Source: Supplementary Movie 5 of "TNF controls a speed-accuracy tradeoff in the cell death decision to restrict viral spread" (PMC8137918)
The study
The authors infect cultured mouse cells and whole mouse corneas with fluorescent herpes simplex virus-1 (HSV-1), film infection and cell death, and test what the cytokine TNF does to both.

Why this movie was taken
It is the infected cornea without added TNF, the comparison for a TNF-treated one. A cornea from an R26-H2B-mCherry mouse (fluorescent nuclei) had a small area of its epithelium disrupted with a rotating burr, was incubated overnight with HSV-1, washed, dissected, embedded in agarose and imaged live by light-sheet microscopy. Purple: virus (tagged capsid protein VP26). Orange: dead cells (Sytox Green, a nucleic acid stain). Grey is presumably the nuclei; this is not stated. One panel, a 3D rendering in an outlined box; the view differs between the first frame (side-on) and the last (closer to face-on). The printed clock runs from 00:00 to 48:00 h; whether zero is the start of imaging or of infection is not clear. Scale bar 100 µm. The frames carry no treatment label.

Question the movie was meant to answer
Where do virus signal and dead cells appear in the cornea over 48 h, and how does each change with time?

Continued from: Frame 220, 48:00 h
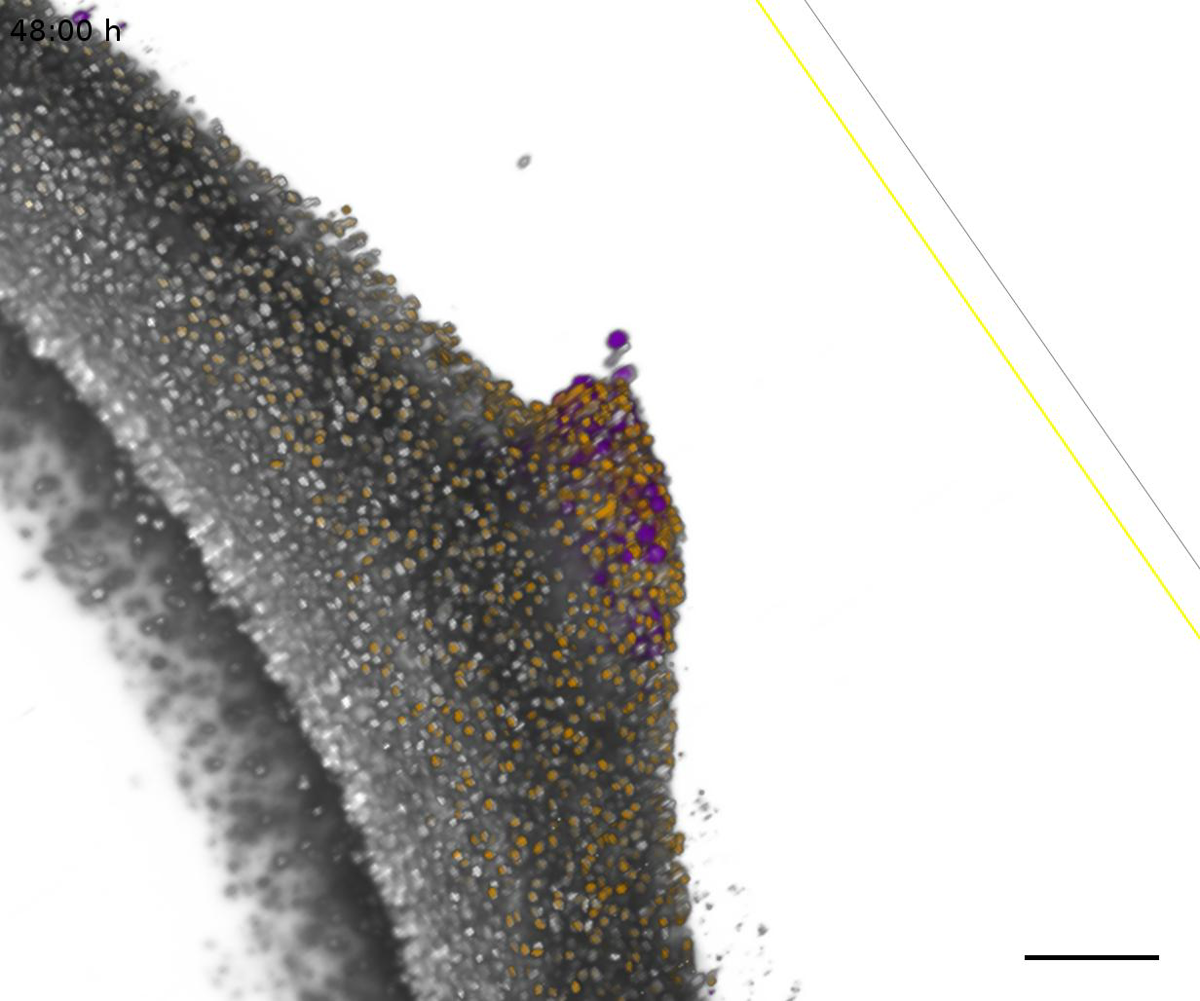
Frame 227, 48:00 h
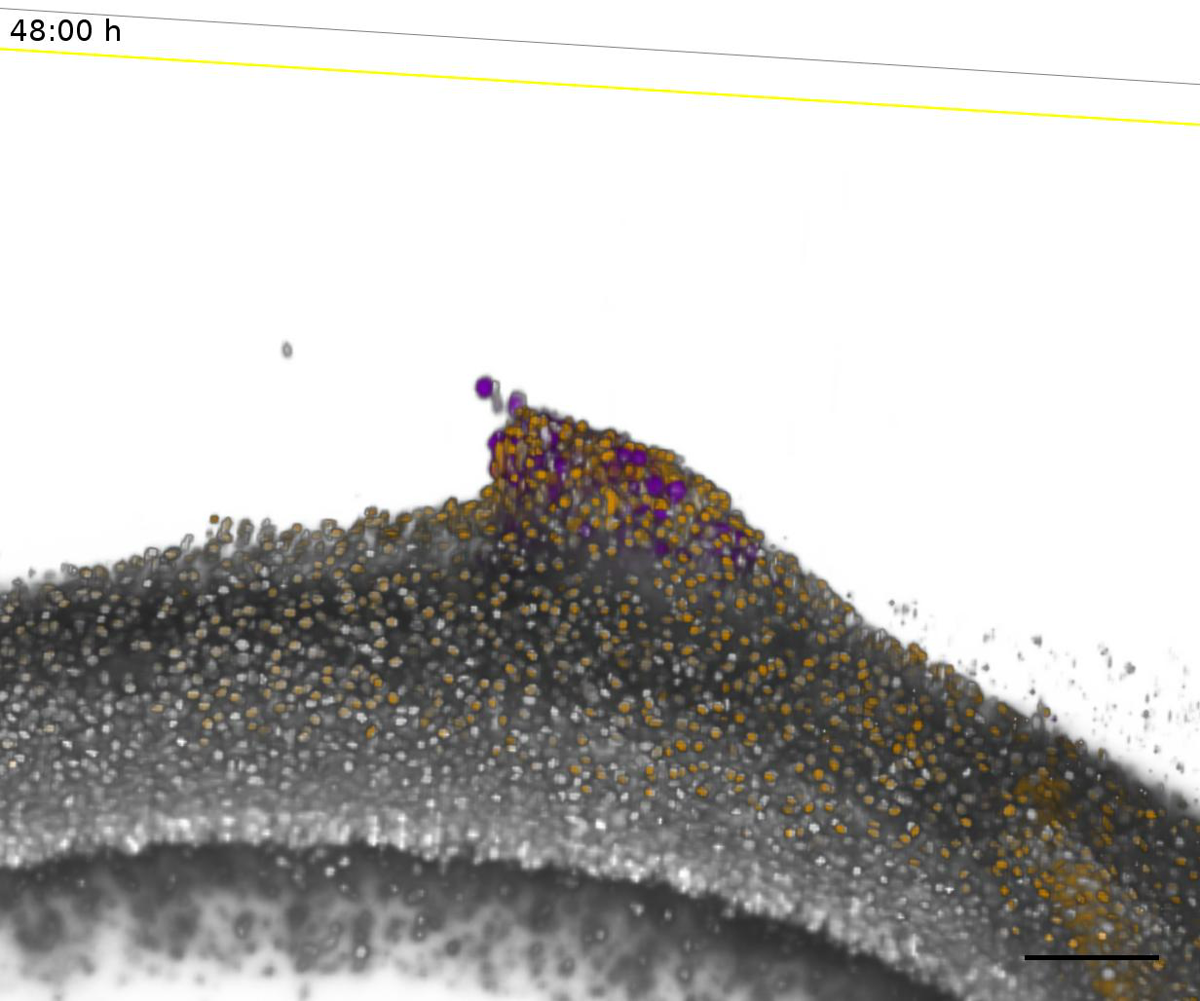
The cornea is still at 48:00 h and is only being turned further within the viewing plane, so neither HSV-1 nor cell death has advanced. The turn brings in epithelium beyond the mound's gentle slope, where a second concentration of Sytox lies about 400-500 µm from the mound's centre and continues past the edge of the view. It contains individual dead cells within a diffuse haze, but no strong VP26.

Clustered death in this explant therefore need not accompany capsid production. The patch could be a remnant of the burr injury, handling damage, or cells that died before making detectable capsids. The haze could be nucleic acid leaking from ruptured cells, or blurred signal from dead cells at another depth.

Small fragments lie off the surface along the same slope, mostly without Sytox or VP26, so they are probably shed nuclear material or debris rather than infected cells. The mound remains the only large VP26-positive focus in view.

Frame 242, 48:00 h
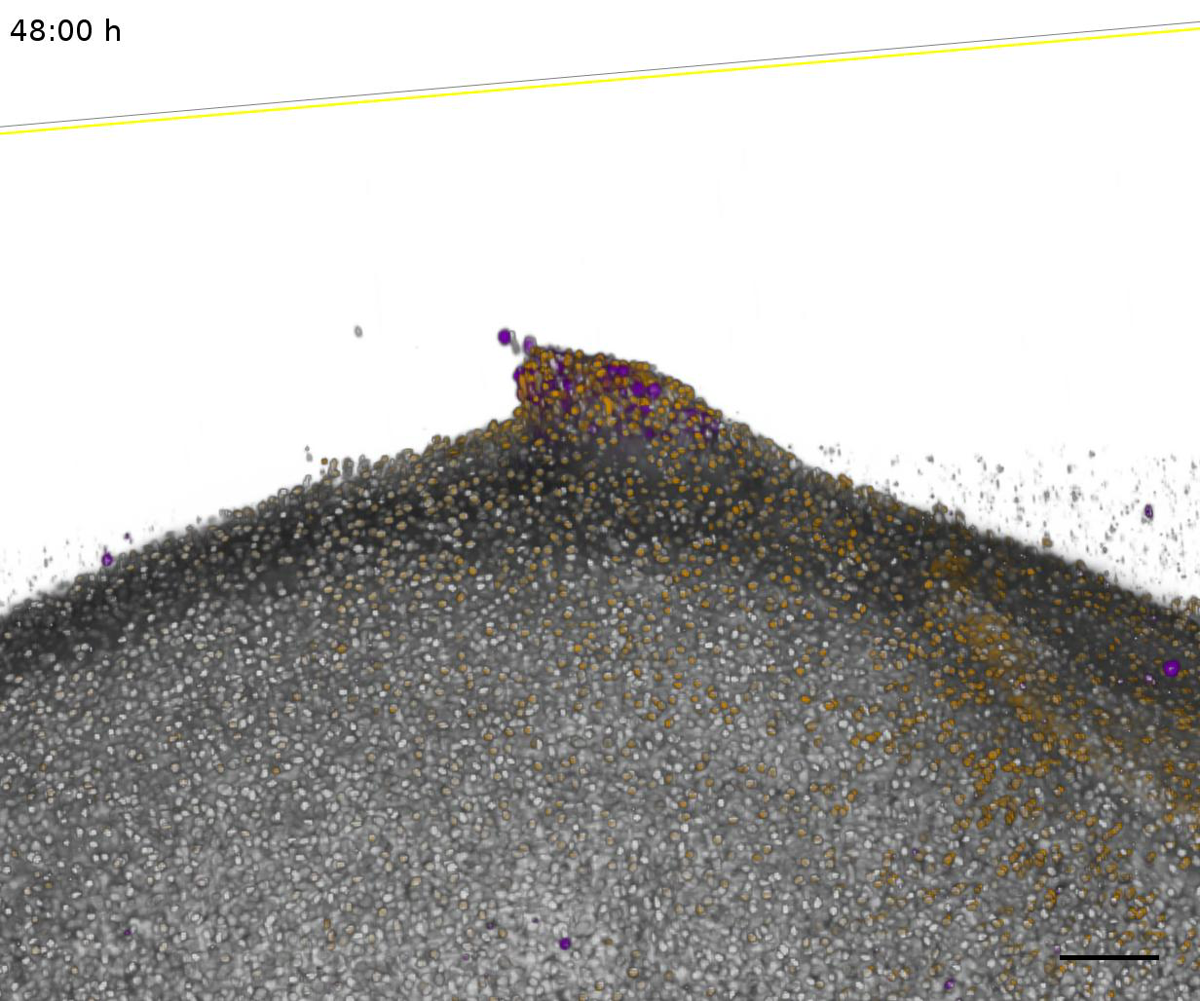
The cornea is still at 48:00 h. A wider view and a shifting digital cut expose more epithelium, so neither HSV-1 nor cell death has advanced. A broad sheet of densely packed, largely Sytox-negative nuclei now fills the space where the inner border lay, so much of the epithelium keeps its membrane integrity despite the mound. These may be deeper cells exposed by an oblique cut, or simply a spared region.

The second concentration of death proves to be an elongated band, at least 300 µm long, with clusters of dead cells beside it and little VP26. That shape favours scraping, handling or a tissue fold over a spreading infection focus, although the straight haze could partly come from image tiling.

A few VP26-positive bodies, some about cell-sized, lie singly across the sheet and outside it. They could be detached infected cells, aggregates or isolated infections, but none has a VP26-positive neighbourhood like the mound's. One correction: the inner border I described partly reflected the cut's position.

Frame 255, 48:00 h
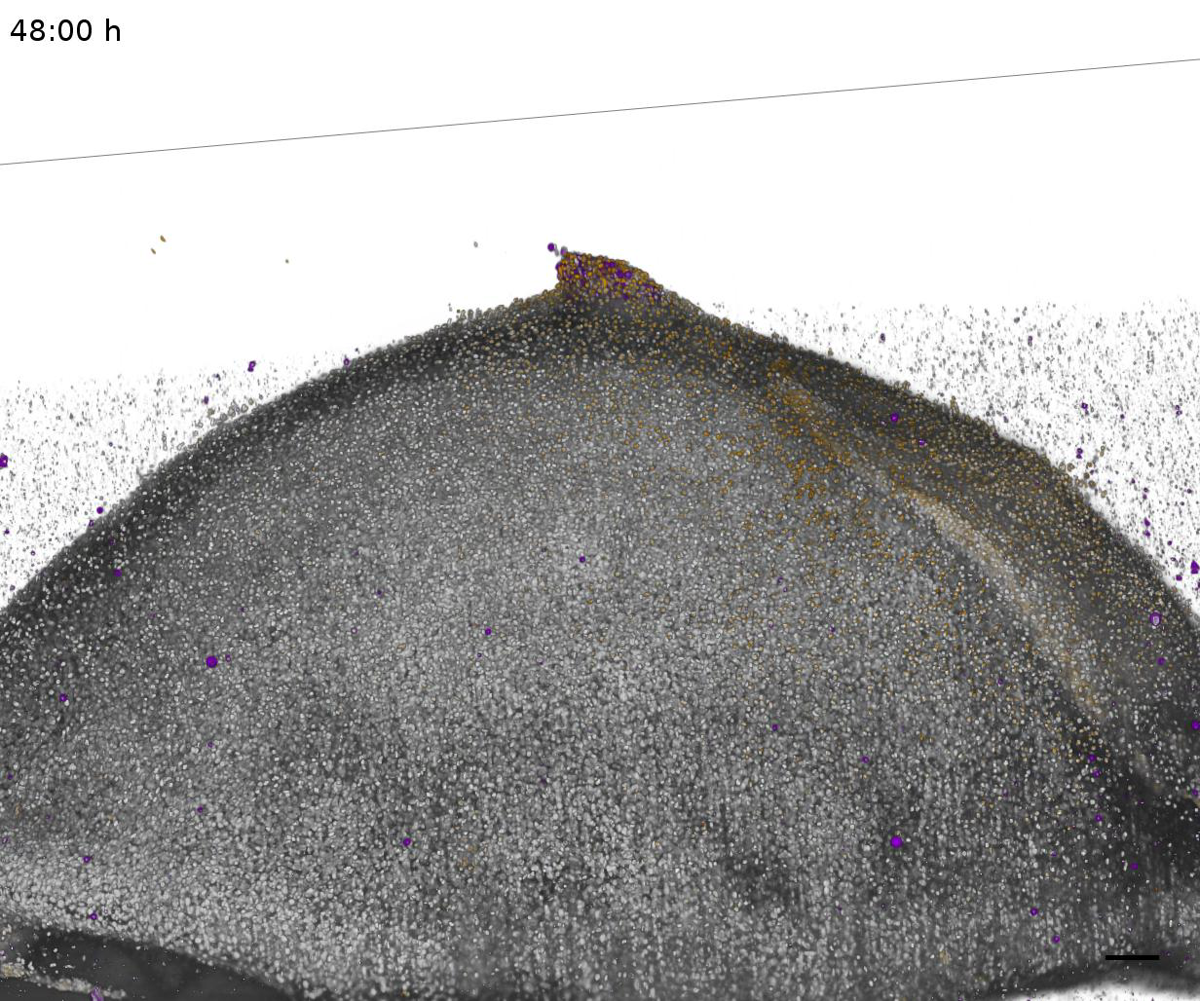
The cornea is still at 48:00 h, and only the magnification has dropped, so neither HSV-1 nor cell death has advanced. Seen across nearly the whole dome, the infection is strikingly local: the VP26-positive mound, about 200 µm wide at the apex, sits on a cap more than 2 mm across. Sytox-positive cells are densest in the mound, its surroundings and one flank, then become sparse across most of the remaining epithelium. General explant failure is therefore unlikely to explain most deaths. Burr injury, nearby infection or signals from infected cells fit this pattern better, although small dead cells are harder to see at this scale.

Single VP26-positive bodies lie scattered over the dome and outside it, without clusters around them, so most are probably debris, aggregates or shed cells.

One correction: the band extends about 900 µm, but its far part is mainly nuclear signal, favouring a fold or tiling seam over a continuous strip of death; the off-tissue fragments' straight upper limits likewise suggest background rather than shed nuclei.

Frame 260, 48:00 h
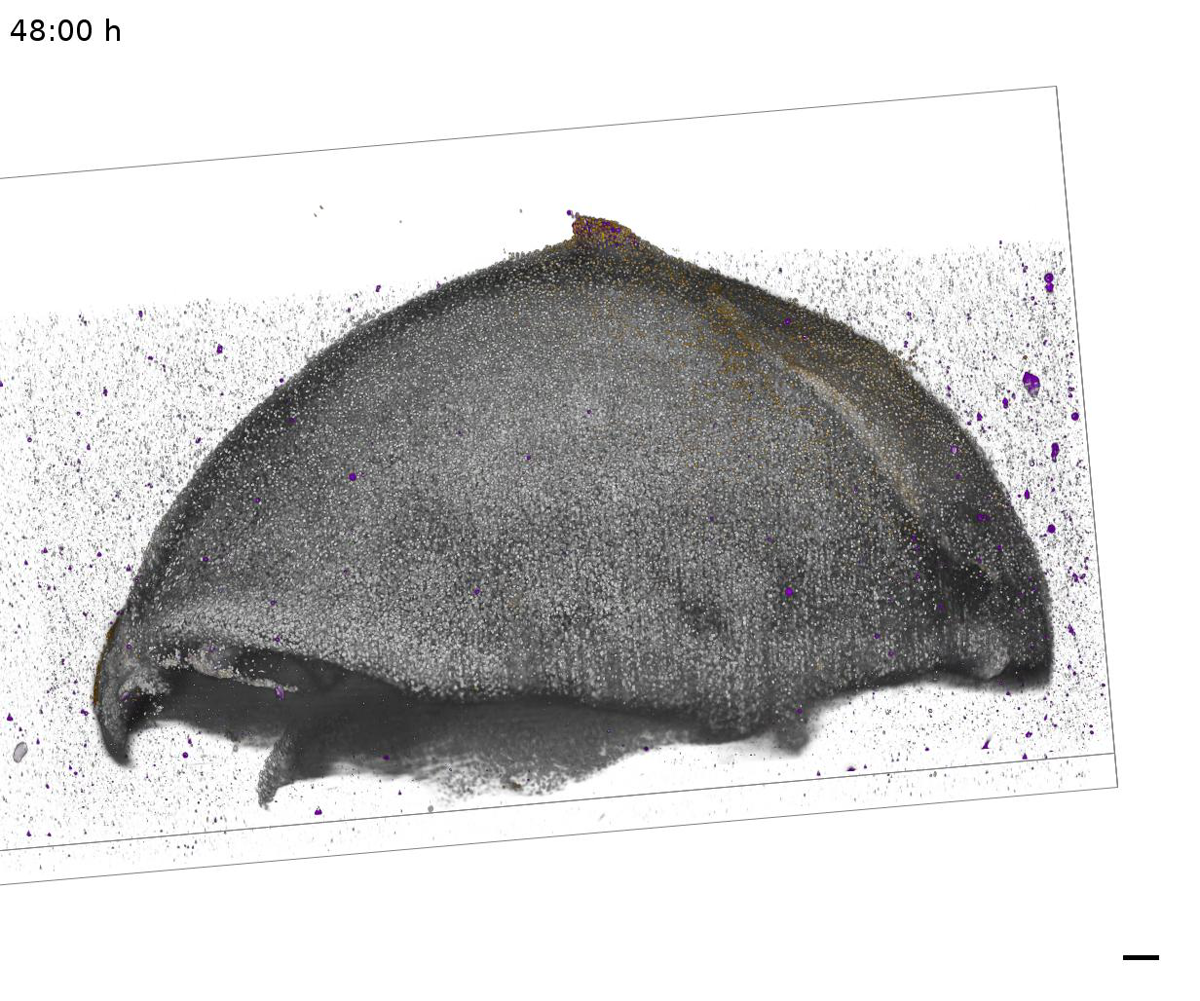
The cornea is still at 48:00 h and only the magnification has dropped, so neither HSV-1 nor cell death has advanced. Nearly the whole explant, about 2.6 mm across, is now in view down to its cut rim, and the apical mound, about 200 µm wide, remains its only large VP26-positive focus.

The rim is ragged, with curled flaps and a loose strip, yet most of it shows little Sytox; one flank edge has a small patch of dead cells, probably from dissection. Cutting thus exposed tissue without visibly starting a second focus. Because the cornea was washed before dissection, the cut edge probably met little free virus, whereas the burr wound was open during exposure. The far side remains hidden.

Some VP26-channel bodies outside the tissue reach roughly 50 µm, larger than a typical epithelial cell. That favours aggregates or debris for these, although smaller ones could still be shed infected cells.

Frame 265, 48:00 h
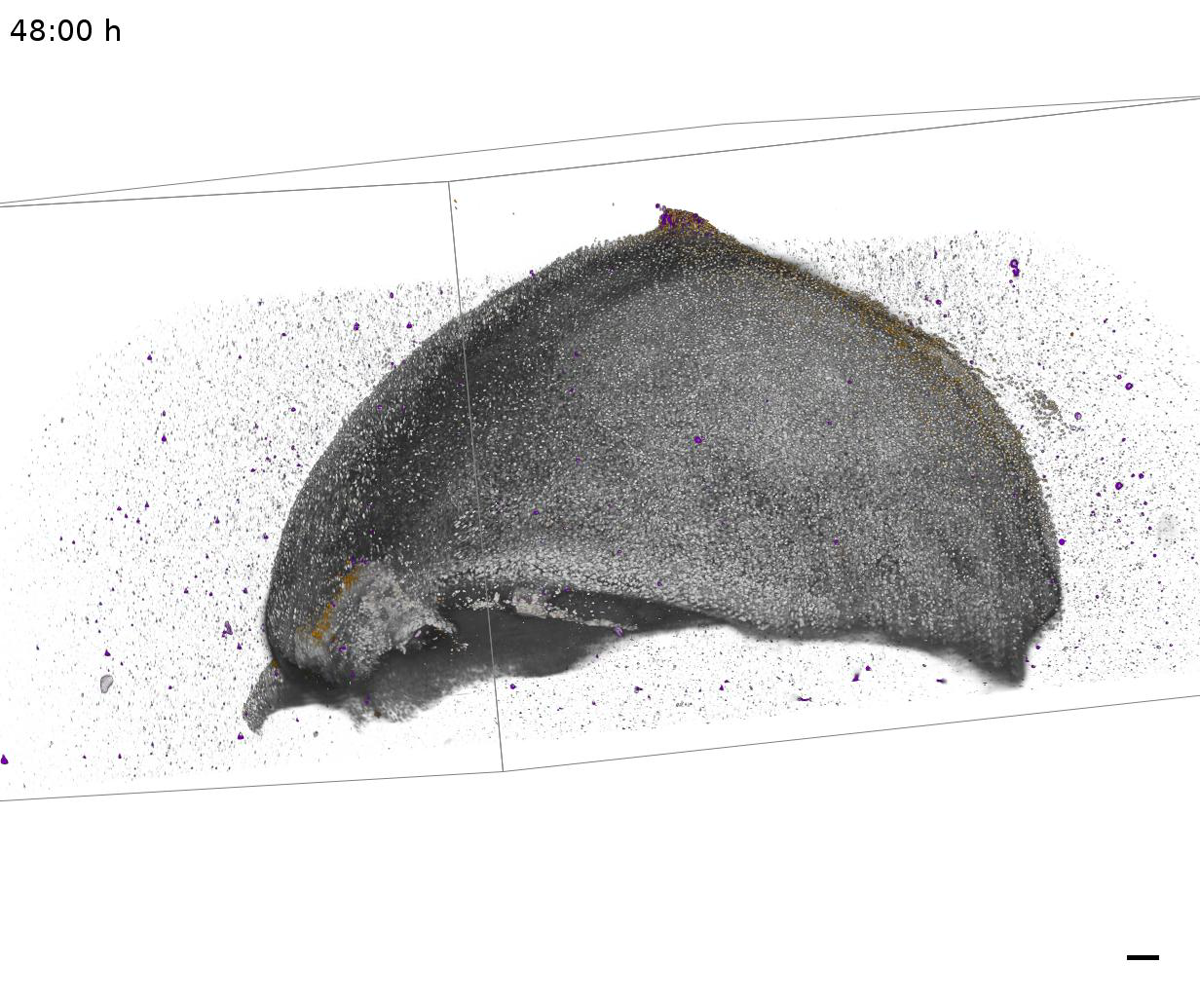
The cornea is still at 48:00 h and is only being turned about its upright axis, so neither HSV-1 nor cell death has advanced. The turn reveals part of the flank hidden before, and its epithelium is mostly Sytox-negative with only isolated VP26 spots. This strengthens the case for a single large focus, though part of the dome is still unseen.

The dead patch at the cut rim turns out to be a narrow strip roughly 250 µm long, beside a flap of exposed, crowded nuclei. That shape fits cutting or forceps damage. A few VP26 spots lie nearby without forming a focus, so injured tissue here shows no sign of sustained capsid production.

At the mound, VP26 looks strongest toward the steep edge, while Sytox continues down the opposite flank, so late producers may be concentrated on one side. A loose cluster also sits just off that flank, perhaps shed cells, which qualifies my dismissal of off-tissue fragments as background.

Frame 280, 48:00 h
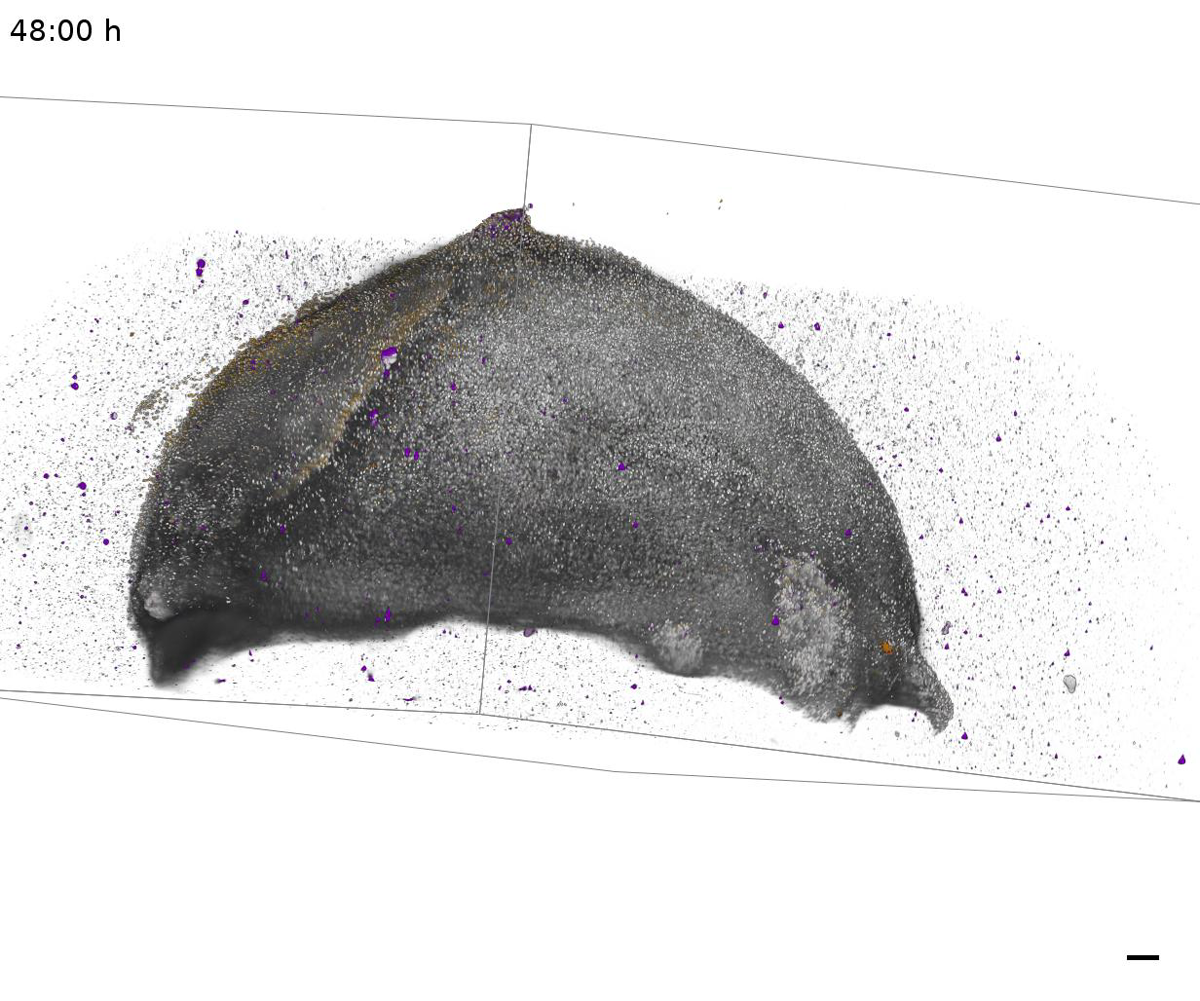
The cornea is still at 48:00 h and is only being turned about its upright axis, so neither HSV-1 nor cell death has advanced. With the flank hidden until now in view, no second large VP26 focus appears, so sustained capsid production is essentially confined to the apical mound.

The Sytox-positive band now proves to be two curved borders, up to about 800 µm long, enclosing a hollow a few hundred micrometres wide whose floor has fewer dead cells. This relief makes the tiling seam I suggested unlikely. The hollow lies on the same side of the injury as the creased, flattened flank at 00:00 h, so it is probably that dent, now rimmed with dead cells, and it began before the focus grew. Bending or handling therefore explains it better than viral spread. Nearby loose fragments fit shedding from it. Little VP26 along these borders shows that damaged epithelium need not become a productive focus.

The large VP26-channel body over one border is not infected tissue: it stands clear of the cornea when seen from the side. Pale rim patches are mostly Sytox-negative, probably exposed tissue at the cut.

